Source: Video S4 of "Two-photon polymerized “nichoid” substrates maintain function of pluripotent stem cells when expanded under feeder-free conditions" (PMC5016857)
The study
The authors grow R1 mouse embryonic stem cells without a feeder layer on three substrates (laser-written 3-D microstructures called nichoids, flat glass, and decellularized kidney matrix) and compare pluripotency and differentiation. The cells form clusters called embryoid bodies (EBs).

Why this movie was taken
It belongs to the long-term control experiment on flat (2-D) glass without microstructures, used to characterise what the cells become by themselves. The cells had the cytokine LIF until day 3 and none afterwards; this field was filmed at day 19. It shows EBs and the cells surrounding them. It is a single-panel transmitted-light recording (similar images in the paper are called phase contrast) from an inverted microscope with a consumer digital camera. There is no fluorescent marker, so the colours report no molecule. No clock or scale bar is printed; frame interval and scale are not given. Many frames are repeats.

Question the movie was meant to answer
Do the EBs or the cells around them show any activity over time in this long-term culture, and if so, where and with what timing?

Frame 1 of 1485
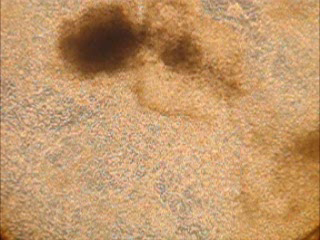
These mouse embryonic stem cells have grown into embryoid bodies rooted in a continuous sheet of outgrown cells. LIF normally holds such cells pluripotent through STAT3. Without it, cells in EBs usually leave that state and form derivatives of all three germ layers, with signals between neighbours producing a mixed, patchy tissue. This culture has had about 16 days without LIF, long enough in other mouse EB cultures for cardiomyocytes to appear and beat spontaneously, as membrane pacemaking drives calcium release and actomyosin shortening, and gap junctions spread the beat.

At this moment the largest EB is so many cells thick that it blocks most of the light. A strand of dense tissue joins it to a smaller EB, which tapers into a tail, and another thick mass lies at the field's edge. Between them the cells form a crowded, uneven carpet with no obvious bare glass. Below the smaller EB, a curved border bounds a smoother area, perhaps a fold or the wall of a fluid-filled cyst.

Shape alone cannot identify cell types here, and one frame cannot show activity. The test is whether any region moves repeatedly, whether EBs and surrounding cells move together, and whether a rhythm emerges; drift would shift the whole field.

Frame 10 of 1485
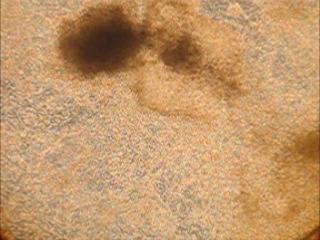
The EBs and the cell sheet stay at rest over this brief interval. The two EBs keep their outlines and spacing, the strand joining them neither shortens nor slackens, and the curved border below the smaller EB holds its position. The fine texture of the surrounding carpet flickers, but no patch of cells moves together in one direction, so this is more likely image compression than cell activity.

This does not show that the tissue is non-contractile. Only a few distinct frames have passed, and in other EB cultures cardiomyocytes spend part of each cycle relaxed while calcium is pumped back into stores and the pacemaker cells slowly depolarise towards the next beat. Stillness here fits either such a pause or tissue that does not contract at all. It does give a resting shape against which any later shortening of the border or strand can be judged.

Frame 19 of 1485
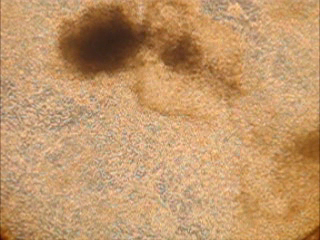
The EBs and surrounding sheet remain mechanically quiet, with no contraction I can separate from image flicker. The large EB, the strand to its smaller neighbour and the tapering tail keep their shape and spacing, and the curved border neither pulls inward nor springs back. In the sheet below that border, the small dark cell groups also stay in the same places relative to each other. The carpet's fine grain changes, but without the shared direction and return expected of tissue being tugged by a beat.

This extends the resting baseline without settling whether the tissue can contract. A slow pacemaker could still be between beats, or any contractile cells could be too few or too deep in the opaque EB to move its edge visibly. Non-contractile tissue would look the same, and without a known frame interval the pause cannot be given a duration.

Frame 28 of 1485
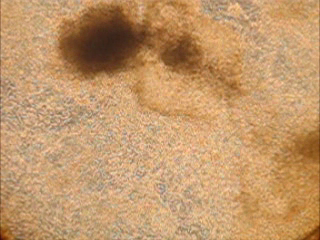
Cells in the sheet have begun to twitch: the outer part of the ridged, crowded patch, below the large EB on the side away from the smaller EB, is in the middle of a small contraction. A second, smaller group near the edge of the field moves with it, and both were still a few frames earlier. The rest of the field stays quiet, including the EBs, the strand, the tail and the sheet around the curved border, so this is neither drift nor compression flicker, which would touch the whole field.

A movement this local and brief fits a few contractile cells shortening together, most likely cardiomyocytes. In other mouse EB cultures rhythmic beating starts at about day 6, and all rhythmically contracting cells there expressed an alpha-myosin heavy chain reporter [PMC2958120]. Here one twitch cannot show a rhythm or identify the cells. Thin tissue shows such a movement better than the opaque core can, so a beat deep inside the EB is not excluded. The still EB edge next to this patch suggests that the pull dies out within the sheet.

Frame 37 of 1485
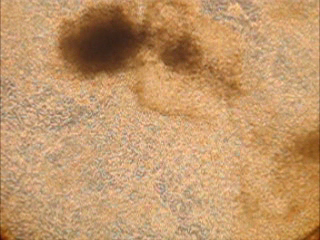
A much larger patch of the sheet has just contracted, and the wave of shortening is now leaving it. The cells just outside the curved border, below the smaller EB, drew together from both sides at about frames 31-34, shortening the patch by roughly 2%, and have almost relaxed by now. The border dipped toward them and is returning. The strip of sheet that runs up the side of the border toward the large EB moved later and is still displaced, so activity reached it after the main patch.

Opposed movement toward a centre, followed by recoil, is what a contracting tissue does and what image flicker cannot do. Cardiomyocytes are the likely source: calcium release drives actomyosin shortening, and reuptake with elastic neighbours restores the length. The delay along the strip suggests an impulse conducted from cell to cell, probably through gap junctions, though a slow mechanical drag is possible. The ridged patch that twitched just before is already at rest, so the two sites did not fire together.

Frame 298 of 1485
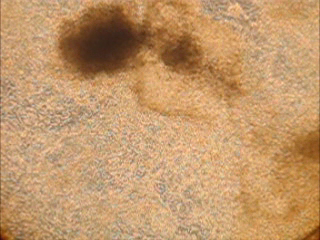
The sheet has become plainly rhythmic. The patch outside the curved border contracts seven times in this interval, at intervals of 30-45 frames, and each time its two sides draw together, then spring back within about ten frames. The border and the tail of the smaller EB are tugged toward the patch at each beat. The smaller EB moves less, and the far side of the large EB does not follow. At this frame the patch has relaxed after a beat near frame 286.

A local rhythm with inward pull and recoil fits spontaneously beating cardiomyocytes. The graded tug suggests that the EBs are passive loads, linked to the patch by junctions and matrix. The ridged patch near the large EB beats to another timetable, five times, including a pause of about 80 frames between beats near 205 and 286, during which the border patch beats twice. That pause is about twice its usual interval, as if one beat were dropped. The two sites therefore probably have separate pacemakers. Complete recoil explains why the architecture at rest is unchanged.

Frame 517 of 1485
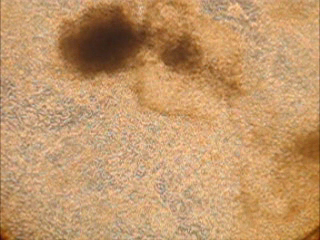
Both beating areas keep going, and neither paces the other. The patch outside the border contracts six more times, at intervals of 30-42 frames, and the ridged patch five times. Several of their beats fall close together, but the ridged patch is first on two occasions and the border patch on three. A single pacemaker driving both should give a fixed order and delay. The quiet sheet between them probably contains too few coupled excitable cells to carry the impulse across.

Within the border patch the order is fixed. Cells just below the border shorten first, and the strip beside it, toward the large EB, follows about one tenth of a cycle later, as expected of one conducted beat. The smooth area inside the border is pulled slightly toward the patch and returns. If it is a fluid-filled cyst, it is being deformed from outside and has neither swollen nor collapsed; a fold would behave alike. At this frame the patch has relaxed after a beat near frame 505.

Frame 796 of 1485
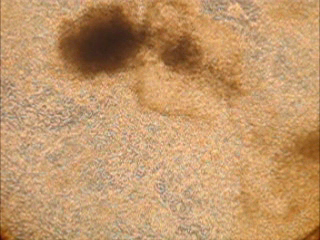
The border patch beats on steadily while the ridged patch falls silent. The cells outside the border contract seven more times, with intervals that vary from 30 to 45 frames and end with two long ones. The cells at the bend of the border are tugged toward the patch each time and return. The ridged patch twitches five times, the last near frame 724, and is then still for the rest of this interval, for longer than its usual 40 frames or so.

That silence is local, because the border patch fires twice during it, near frames 730 and 775. A skipped pacemaker discharge, or an impulse that failed to spread inside the small ridged group, could explain it; a change in temperature or medium should have affected both sites. Shortening in the border patch is as strong as in earlier beats, so there is no sign of fatigue. Both sites are relaxed at this frame, and complete recoil after each beat, with calcium returned to stores and elastic matrix lengthening the cells, keeps the tissue in its original shape.

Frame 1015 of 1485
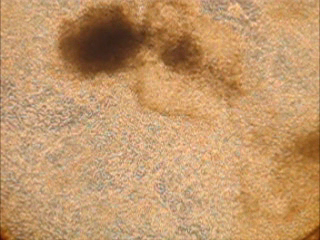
The border patch contracts six more times at intervals of 33-45 frames, and each beat follows the same route. Shortening appears first in the sheet just below the border. It then reaches the strip running up beside the border toward the large EB, and a thin arm of sheet leading away from both EBs, about four frames later. The ridged patch has resumed, with five twitches out of step with these.

The distant arm argues for conduction rather than simple drag. Its far end changes more than the tissue around it, and later than the border and tail, which are pulled almost with the patch. Coupled cardiomyocytes along the strip and arm, probably joined by gap junctions, would do this.

The mechanical load stays small. Averaged over these beats, the smaller EB moves toward the patch by only about one sixth of the movement of the patch's own cells, and the far side of the large EB does not move. At this frame the border patch is relaxed, with junctions and adhesions bringing its cells back to the same resting length.

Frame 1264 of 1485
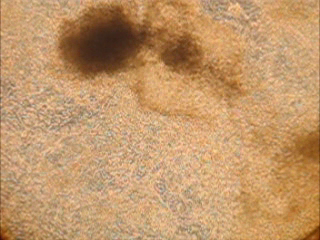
This frame separates the two rhythms: the ridged patch is twitching while the border patch and the EBs are at rest. The border patch last contracted near frame 1240.

The interval began with the longest pause so far in the border patch, about 60 frames between beats near 994 and 1054, against an average of about 37. The ridged patch twitched in the middle of that pause, so the border patch's own pacemaker, or the spread from it, was delayed while the other site continued. The border patch then gave five more beats at intervals of 30-45 frames, at full strength. One long interval that is not a multiple of the usual one suggests a late discharge better than a simple dropped beat, though one event cannot decide.

A very small shift of the whole field near frame 1090 includes still tissue and is not a contraction. The beating lies in the outgrown cells, where cardiomyocytes are the likely source. The EBs show only the small pull on the side facing the border patch.

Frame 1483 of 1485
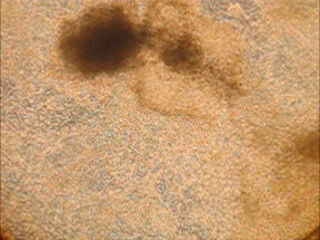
The recording ends between beats. The patch outside the border contracted six more times, the last near frames 1468-1471, and has fully relaxed here. In that last beat its two sides drew together, the strip toward the large EB followed, and the border was tugged inward before everything recoiled within about ten frames. The ridged patch twitched five times, the last near frame 1450, still out of step with the border patch.

After 39 beats of the border patch, the strand, tail and border hold the same resting shape. Shortening has not weakened, so calcium cycling and actomyosin force are being sustained, and the adhesions return the cells elastically rather than slipping. The EBs show no beat of their own; the smaller EB and its tail only follow the pull of the patch, although weak contraction in their opaque cores could be hidden. Directed shortening, recoil, rhythm and conduction-like delay together make cardiomyocytes the probable source. A cardiac marker or calcium imaging would be needed to name the cells and locate their pacemakers.

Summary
Without LIF, this day-19 mouse ES culture has formed opaque EBs rooted in a cell sheet, and parts of that sheet beat throughout the movie. The largest active patch lies just outside the curved border, below the smaller EB. It contracts 39 times: its two sides draw together by about 2% and recoil within about ten frames. The movement then reaches a strip beside the border, toward the large EB, and a thin arm leading away from the EBs, about four frames later. A second, smaller area in the ridged cells near the large EB twitches about 33 times on its own timetable. The resting architecture never changes.

Spontaneously beating cardiomyocytes are the likely source. In other mouse EB cultures all rhythmically contracting cells expressed a cardiac myosin reporter [PMC2958120], and mouse ES-derived cardiomyocytes express the connexins needed for conduction [PMC4575154]. Pacemaking currents and calcium release would trigger actomyosin shortening, and calcium reuptake with elastic neighbours would restore length. Cell identity is inferred from the movement, not shown by a marker.

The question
Yes. The cells around the EBs are active, rhythmically and at two separate places. The border patch beats from about frame 31 to 1471, on average every 38 frames (range 30-60). The ridged patch beats from about frame 28 to 1450, every 44 frames on average (27-81). The EBs show no beat of their own. The border, the tail and the smaller EB are tugged slightly toward the border patch at each beat, as is the near side of the large EB; its far side and the thick mass at the field's edge are not. Weak contraction inside the opaque cores could be hidden. With no frame interval, beats per minute are unknown.

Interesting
1. The two areas keep independent time. Beats of the ridged patch fall at all phases of the border patch's cycle, and close coincidences are no commoner than chance. Two pacemakers separated by poorly coupled cells would explain this. I am confident of the independence, less of the cause. Connexin 43 staining of the sheet between them, and pacing one site while imaging calcium at the other, would test it.

2. Both rhythms are uneven. The ridged patch twice pauses for about 80 frames (205-286 and 724-802), near twice its usual interval, which fits a dropped beat or failed spread. The border patch has one long interval, 60 frames (994-1054), not a simple multiple, which fits a late discharge. I am confident of the pauses, unsure of the mechanism. A multielectrode array would show whether the pacemaker or conduction failed.

3. Each beat of the border patch probably spreads as a conducted wave. The late strip and distant arm move more than the tissue around them, while the border and tail move almost with the patch, which argues against passive drag. The delay is only one or two distinct images, so I am moderately sure. Faster imaging with a calcium dye and a gap-junction blocker would separate conduction from slow mechanical pull.

